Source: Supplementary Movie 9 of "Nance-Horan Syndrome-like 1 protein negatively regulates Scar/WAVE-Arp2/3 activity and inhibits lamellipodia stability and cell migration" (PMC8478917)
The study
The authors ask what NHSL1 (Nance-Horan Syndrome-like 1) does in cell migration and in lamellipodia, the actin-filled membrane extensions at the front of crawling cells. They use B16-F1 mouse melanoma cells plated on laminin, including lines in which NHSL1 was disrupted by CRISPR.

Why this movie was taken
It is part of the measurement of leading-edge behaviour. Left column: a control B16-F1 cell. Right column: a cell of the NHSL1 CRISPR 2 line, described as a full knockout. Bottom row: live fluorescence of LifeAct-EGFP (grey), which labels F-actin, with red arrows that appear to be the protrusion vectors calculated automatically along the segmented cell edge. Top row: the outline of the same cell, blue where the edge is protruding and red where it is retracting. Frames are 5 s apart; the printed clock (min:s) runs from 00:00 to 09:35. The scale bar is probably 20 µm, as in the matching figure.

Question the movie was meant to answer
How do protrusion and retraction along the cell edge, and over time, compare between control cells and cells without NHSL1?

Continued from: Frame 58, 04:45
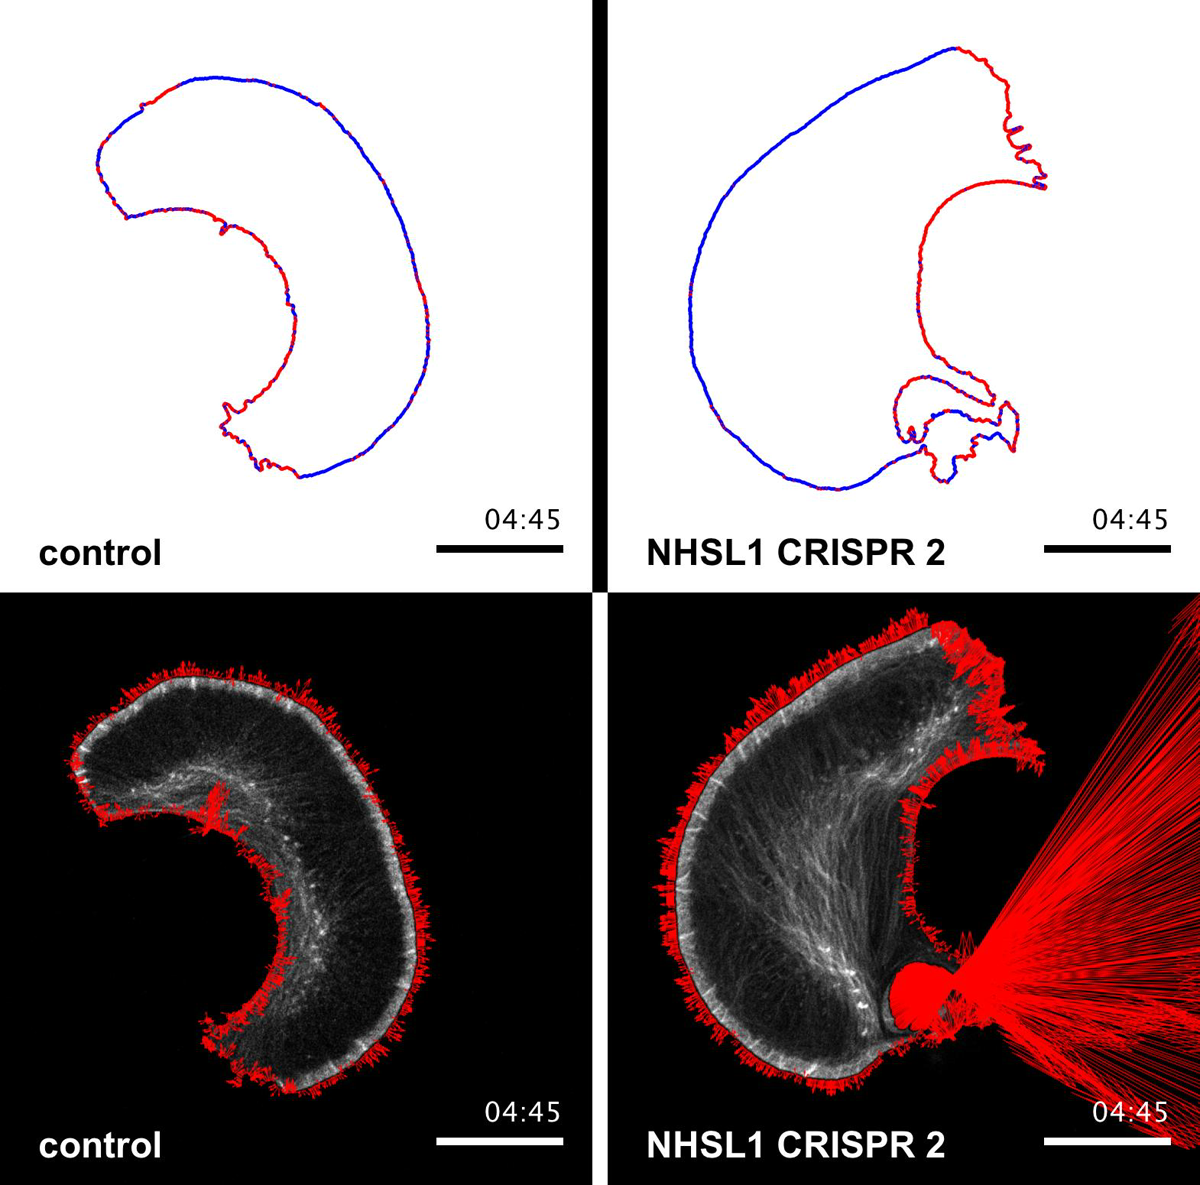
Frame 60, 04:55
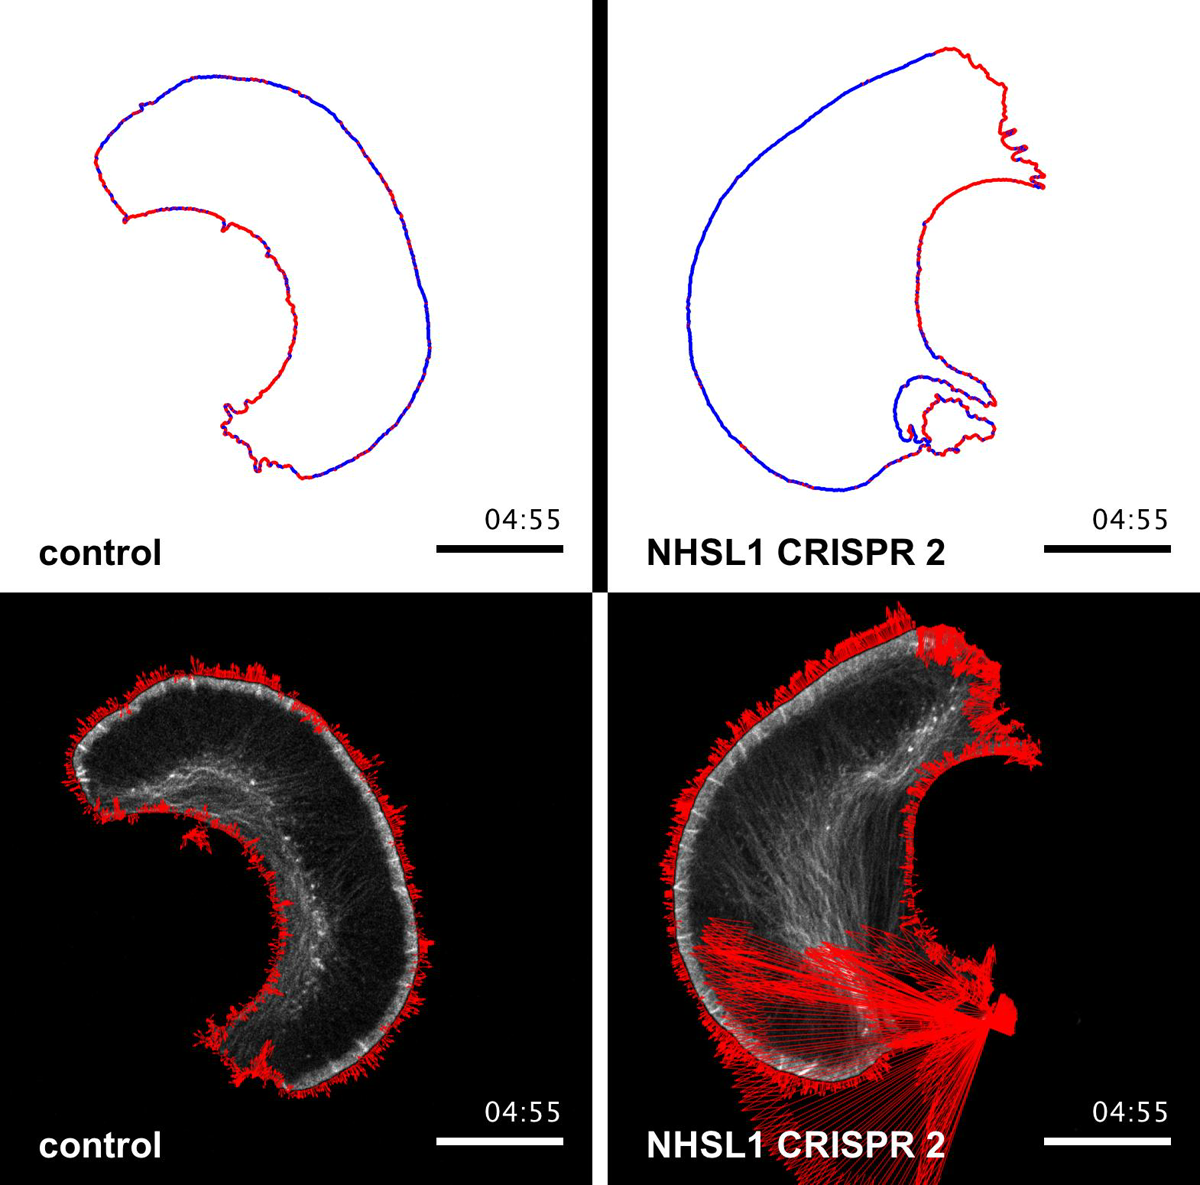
Both cells keep crawling, and in the knockout the boundary between pushing and retracting membrane shifts. At 04:45 its front protrudes right up to the upper corner, but by 04:55 the last 2 to 3 µm are retracting and the corner itself has been drawn in by about 1 µm. The upper flank follows by a similar amount, while its far tip stays put. Contraction is probably overcoming actin-driven protrusion at that end, where lamellipodium meets flank, although one such step could still be reversed. The rest of the knockout's front protrudes almost unbroken, gaining roughly 0.4 µm at most.

The control's front gains only about 0.2 µm or less, and short retractions return along its upper arc and upper flank, again fitting near-balanced assembly and rearward flow, or detection noise.

The inner edge of the knockout's tail has not begun protruding, despite its changed sign: its position barely moves. The giant vectors come from part of the loose fragment dropping out of the outline.

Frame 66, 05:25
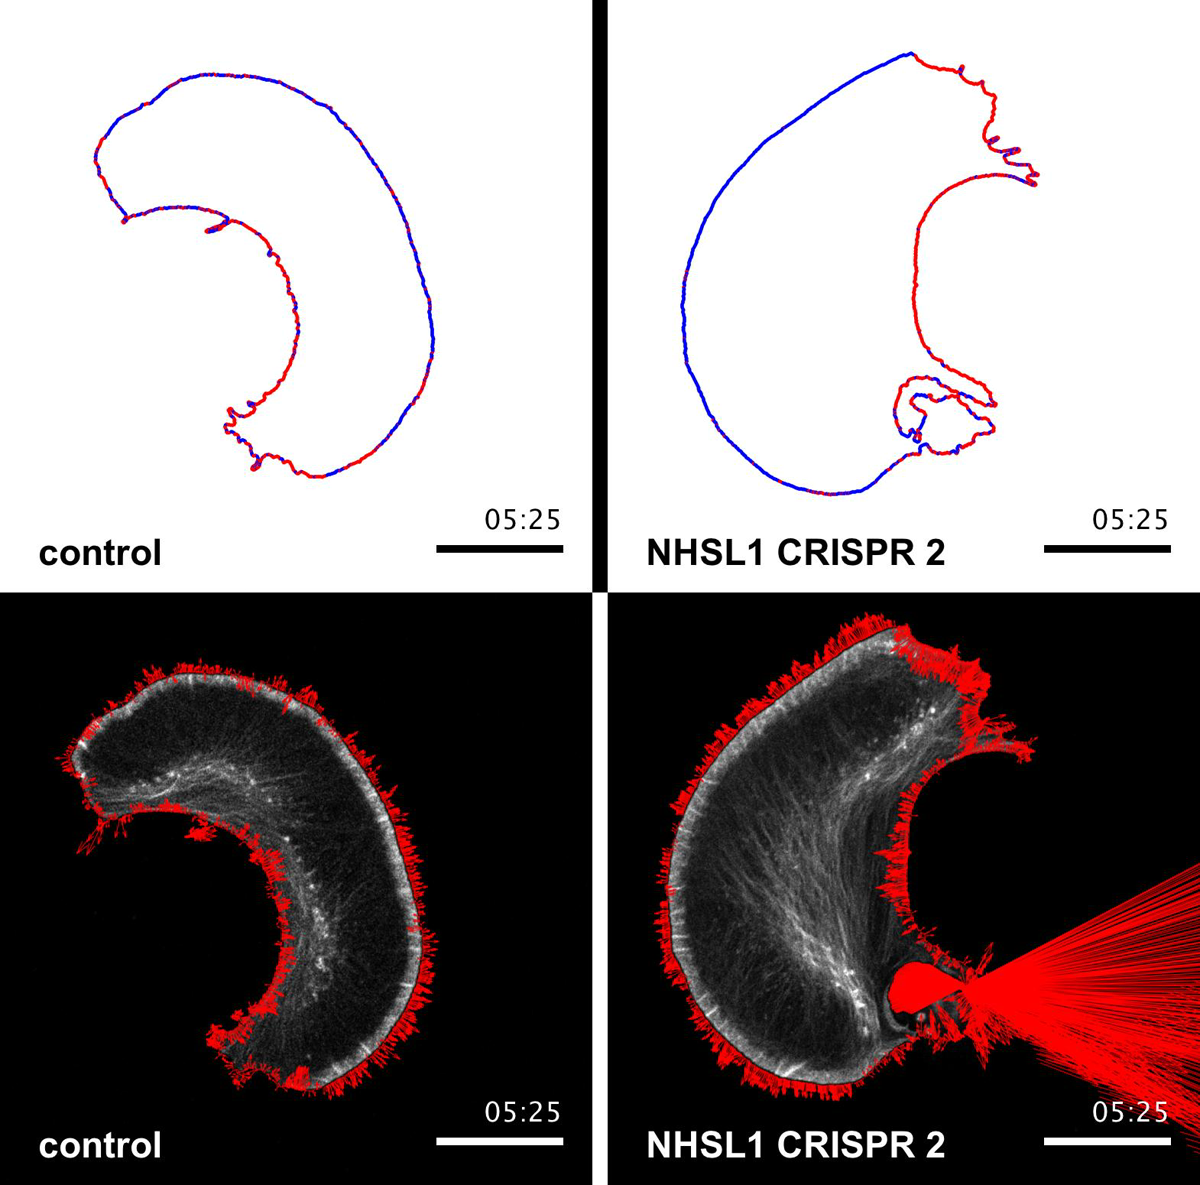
Contraction keeps winning at the knockout's upper corner, so the boundary shift at 04:55 was not a brief step. Over 30 s the edge at the corner is drawn in by up to roughly 3 µm, and the point where pushing membrane gives way to retracting flank moves several micrometres along the front. The flank's far tip, which had been holding, now moves in by about 1 µm, probably as its laminin adhesions yield too.

The rest of the knockout's front protrudes almost unbroken, gaining about 0.7 to 0.9 µm. The control gains about 0.5 µm at its leading edge and about 0.3 µm along its upper arc, where retractions still flicker, and its lower end keeps being drawn in by up to about 1 µm. The recurring difference persists, still from one cell of each kind.

A thin projection about 3 µm long appears along the control's rear from 05:05, probably a retraction fibre only now detected, since the rear moves little there. The knockout's giant vectors come from the outline flickering around the bay between its tail base and lower flank. That bay has been there since the start, and the drifting fragment now partly fills its mouth.

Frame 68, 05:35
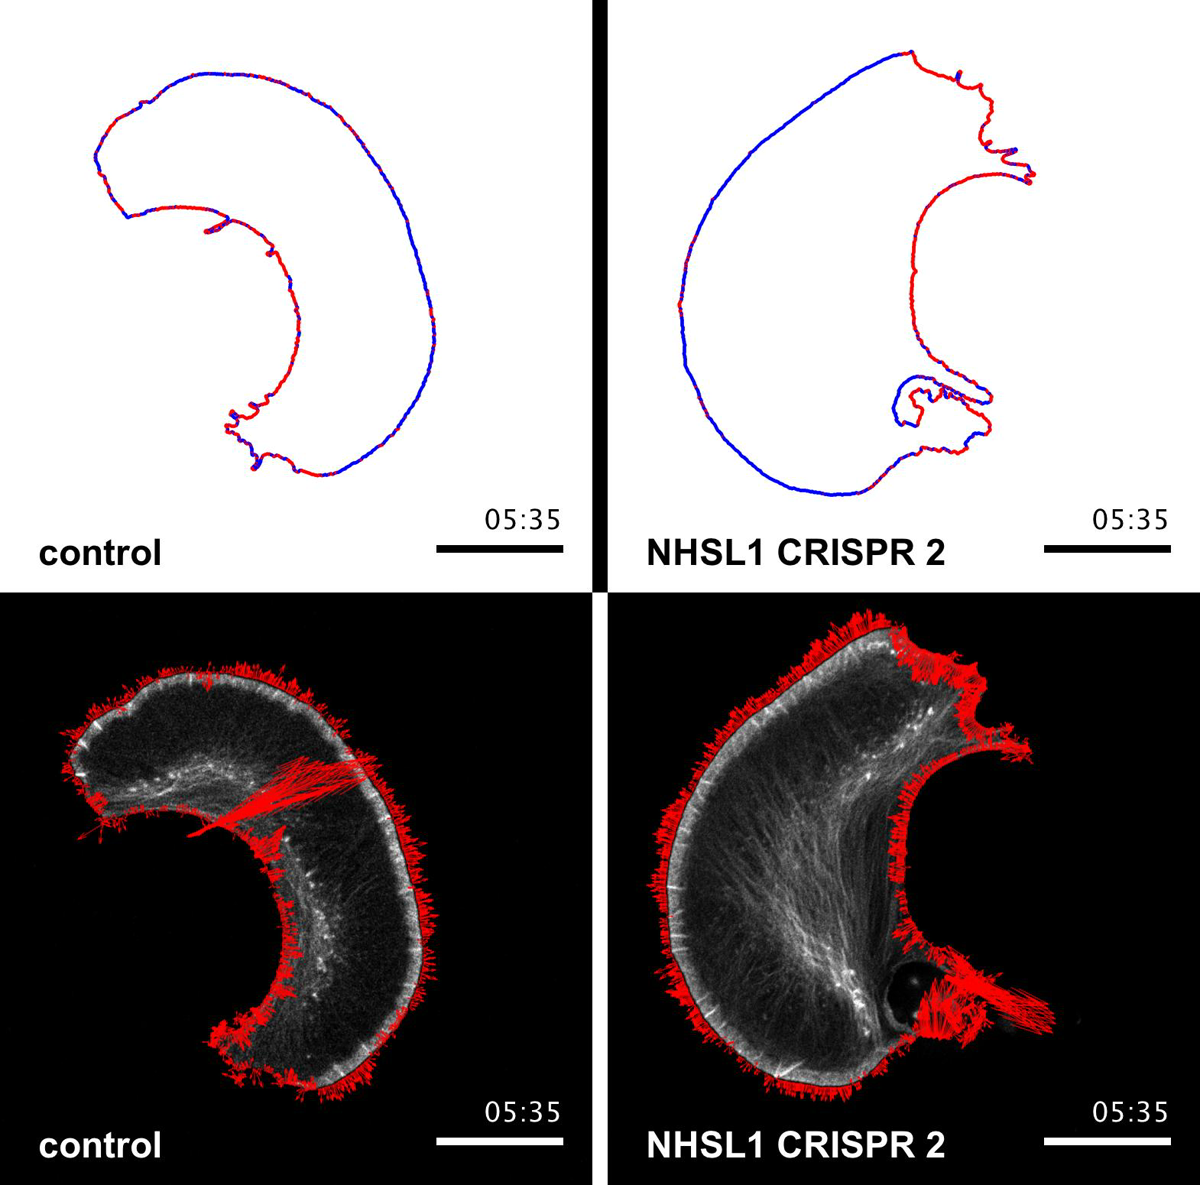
Both cells keep crawling in the same state, and the pull on the knockout's upper corner has paused. The corner stays within about 0.2 µm of its position at 05:25 and the front protrudes right up to it, so actin assembly and contraction may briefly be balanced there. Contraction still seems to dominate beyond the corner: the flank and its far tip are drawn in by about 0.5 to 0.8 µm.

The knockout's leading edge gains about 0.3 to 0.4 µm, against 0.2 µm or less in the control, whose upper arc still shows scattered short retractions. The knockout shows brief sign changes too, so its front is not perfectly steady.

Now uncovered, the dark round space beside the knockout's tail is as empty of LifeAct as the background outside the cell, and it occupies the bay between tail base and lower flank that was open at the start. It is therefore most simply outside space, bordered by the cell's own thin F-actin rim and partly closed off by the loose fragment, whose specks lie inside, rather than a large vacuole. The long vectors near the tail and across the control are edge mismatches.

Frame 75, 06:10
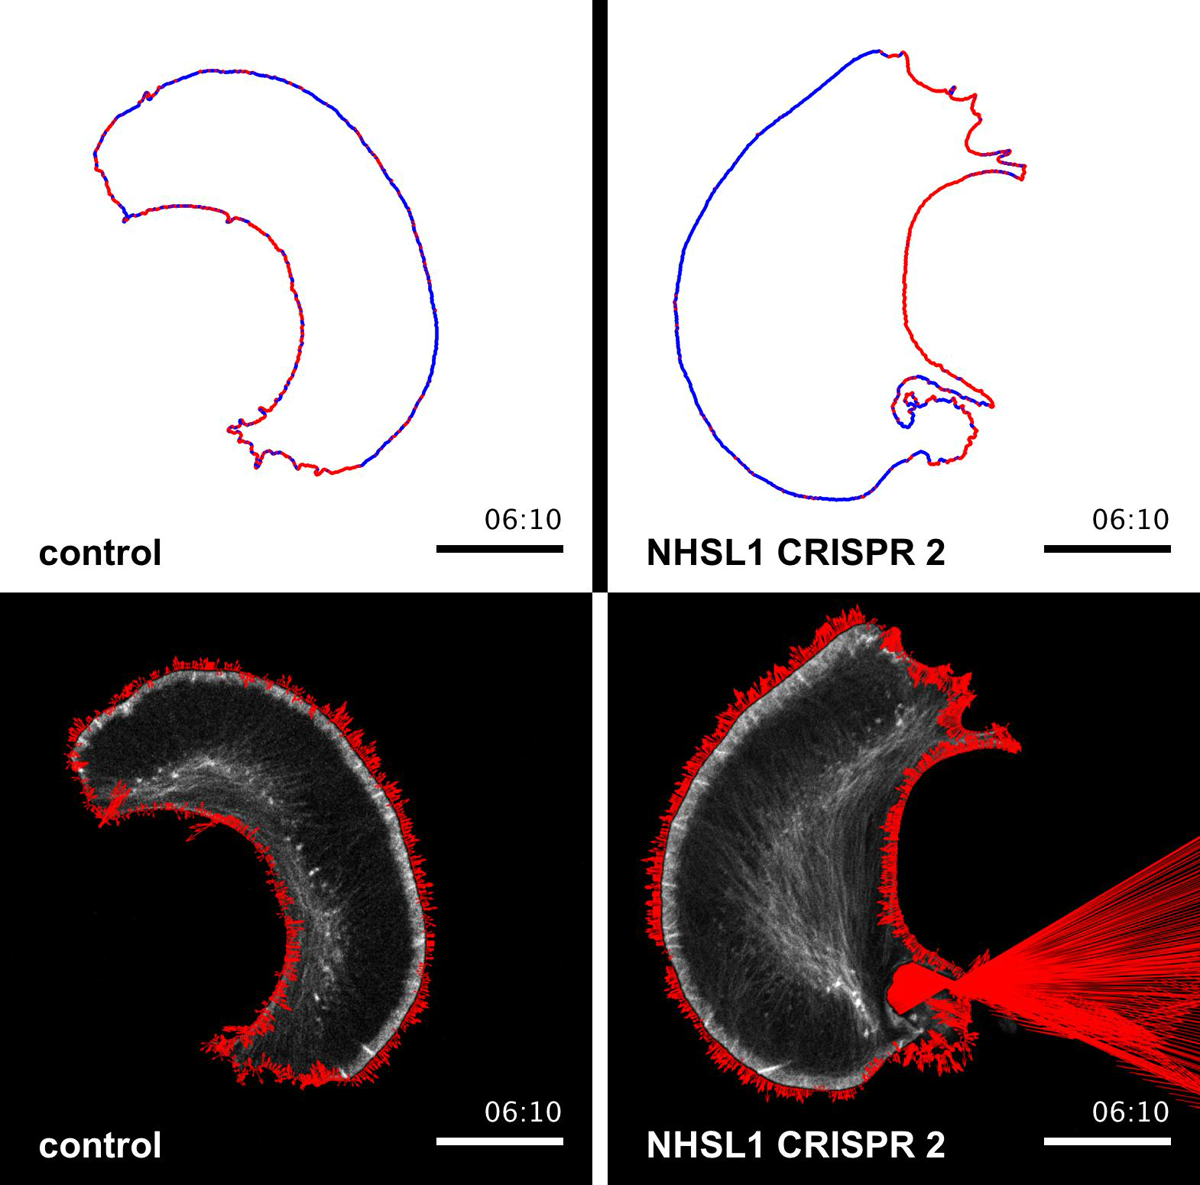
Both cells keep crawling, and the knockout's upper corner gives way again after its brief hold. The corner is drawn in by roughly 1.5 µm, and protruding membrane now ends about 4 µm farther along the front, so contraction is probably outpacing actin assembly there once more. The adjoining flank recedes by about 1 to 2 µm and its far tip by about 1 µm.

Elsewhere the knockout's front gains up to about 1 µm, still almost unbroken, and its concave rear follows by a similar amount, so the cell body translocates rather than simply spreading. The control's leading edge and rear each advance about 0.5 to 0.7 µm. Its upper flank barely moves, while its lower front end goes on retracting by up to about 1 µm, as it has slowly done since about 04:00. The retracting zone now reaches farther along the front, so the control too is losing front from one end.

The thin projection on the control's rear repeatedly shortens and reappears, which suggests a fibre near the detection limit. The giant vectors near the knockout's tail are outline mismatches around the fragment and the bay it partly fills.

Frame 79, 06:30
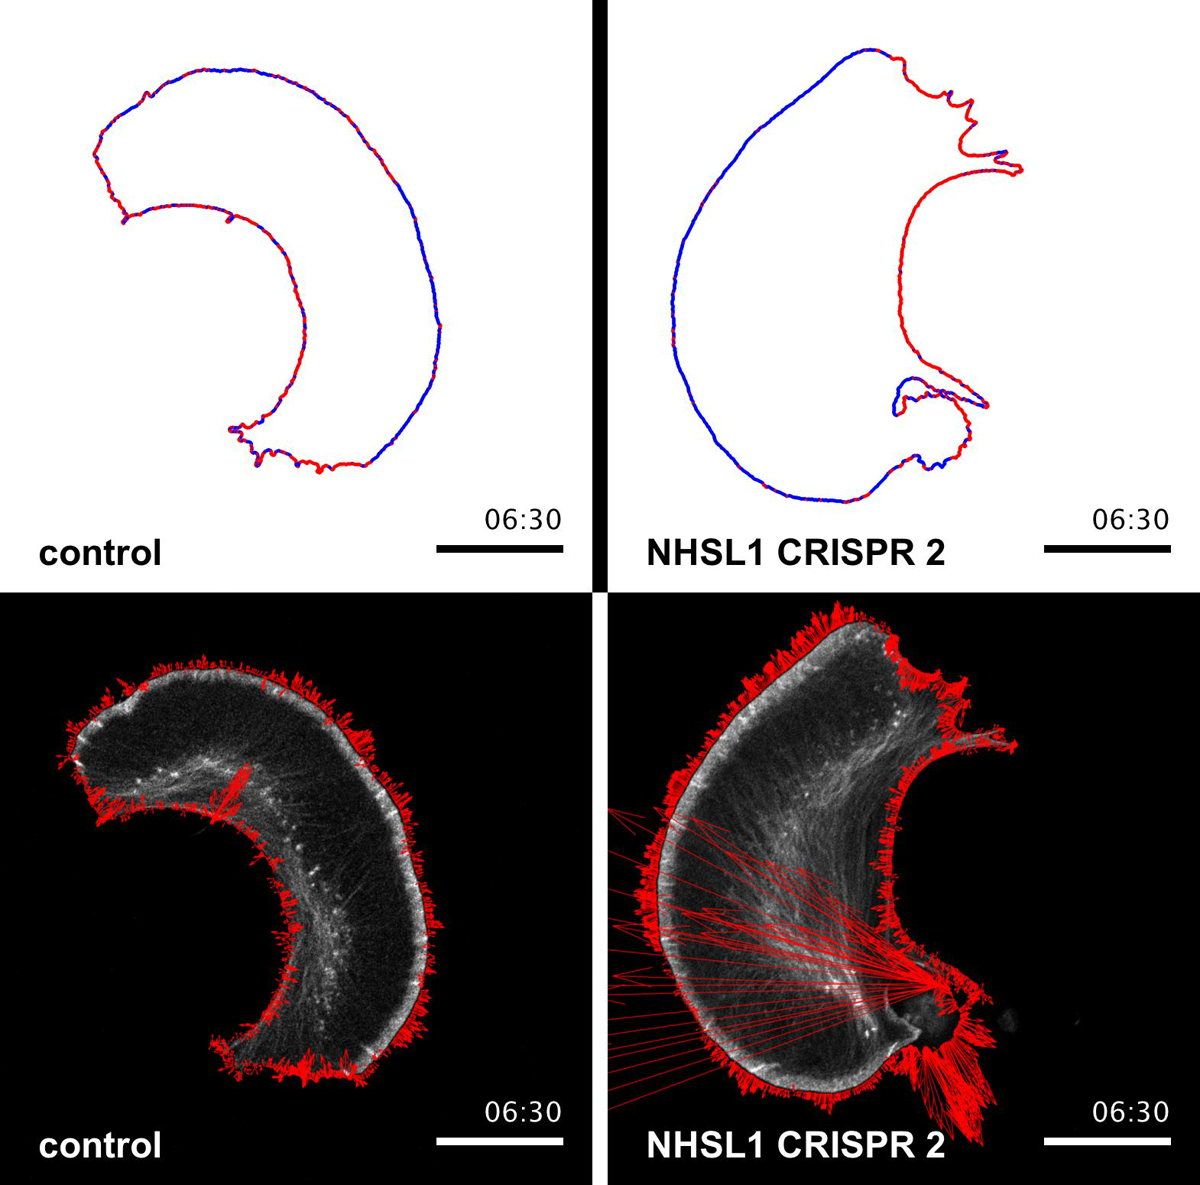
Both cells keep crawling, and the gap between them narrows: over these 20 s the knockout's front gains about 0.4 to 0.5 µm and the control's leading edge about 0.3 to 0.4 µm, while the control's upper arc gains about 0.2 µm or less. The knockout's front still protrudes with fewer breaks, but a few brief stalls dot its arc. This interval therefore supports a difference in steadiness more than in speed, still in one cell of each kind.

The rears keep pace. The control's concavity follows by about 0.3 µm, the knockout's by about 0.6 µm. The knockout's upper corner is drawn in by roughly 1 µm and rounds off, and its flank tip and tail tip also shorten slightly, consistent with contraction against slowly yielding laminin adhesions.

The fragment filling the bay beside the knockout's tail shows faint LifeAct signal. The separate oval body beyond the tail stub stays still: it is the former end of the tail, left on the laminin as the cell moves off. The giant vectors follow the changing segmentation of the fragment.

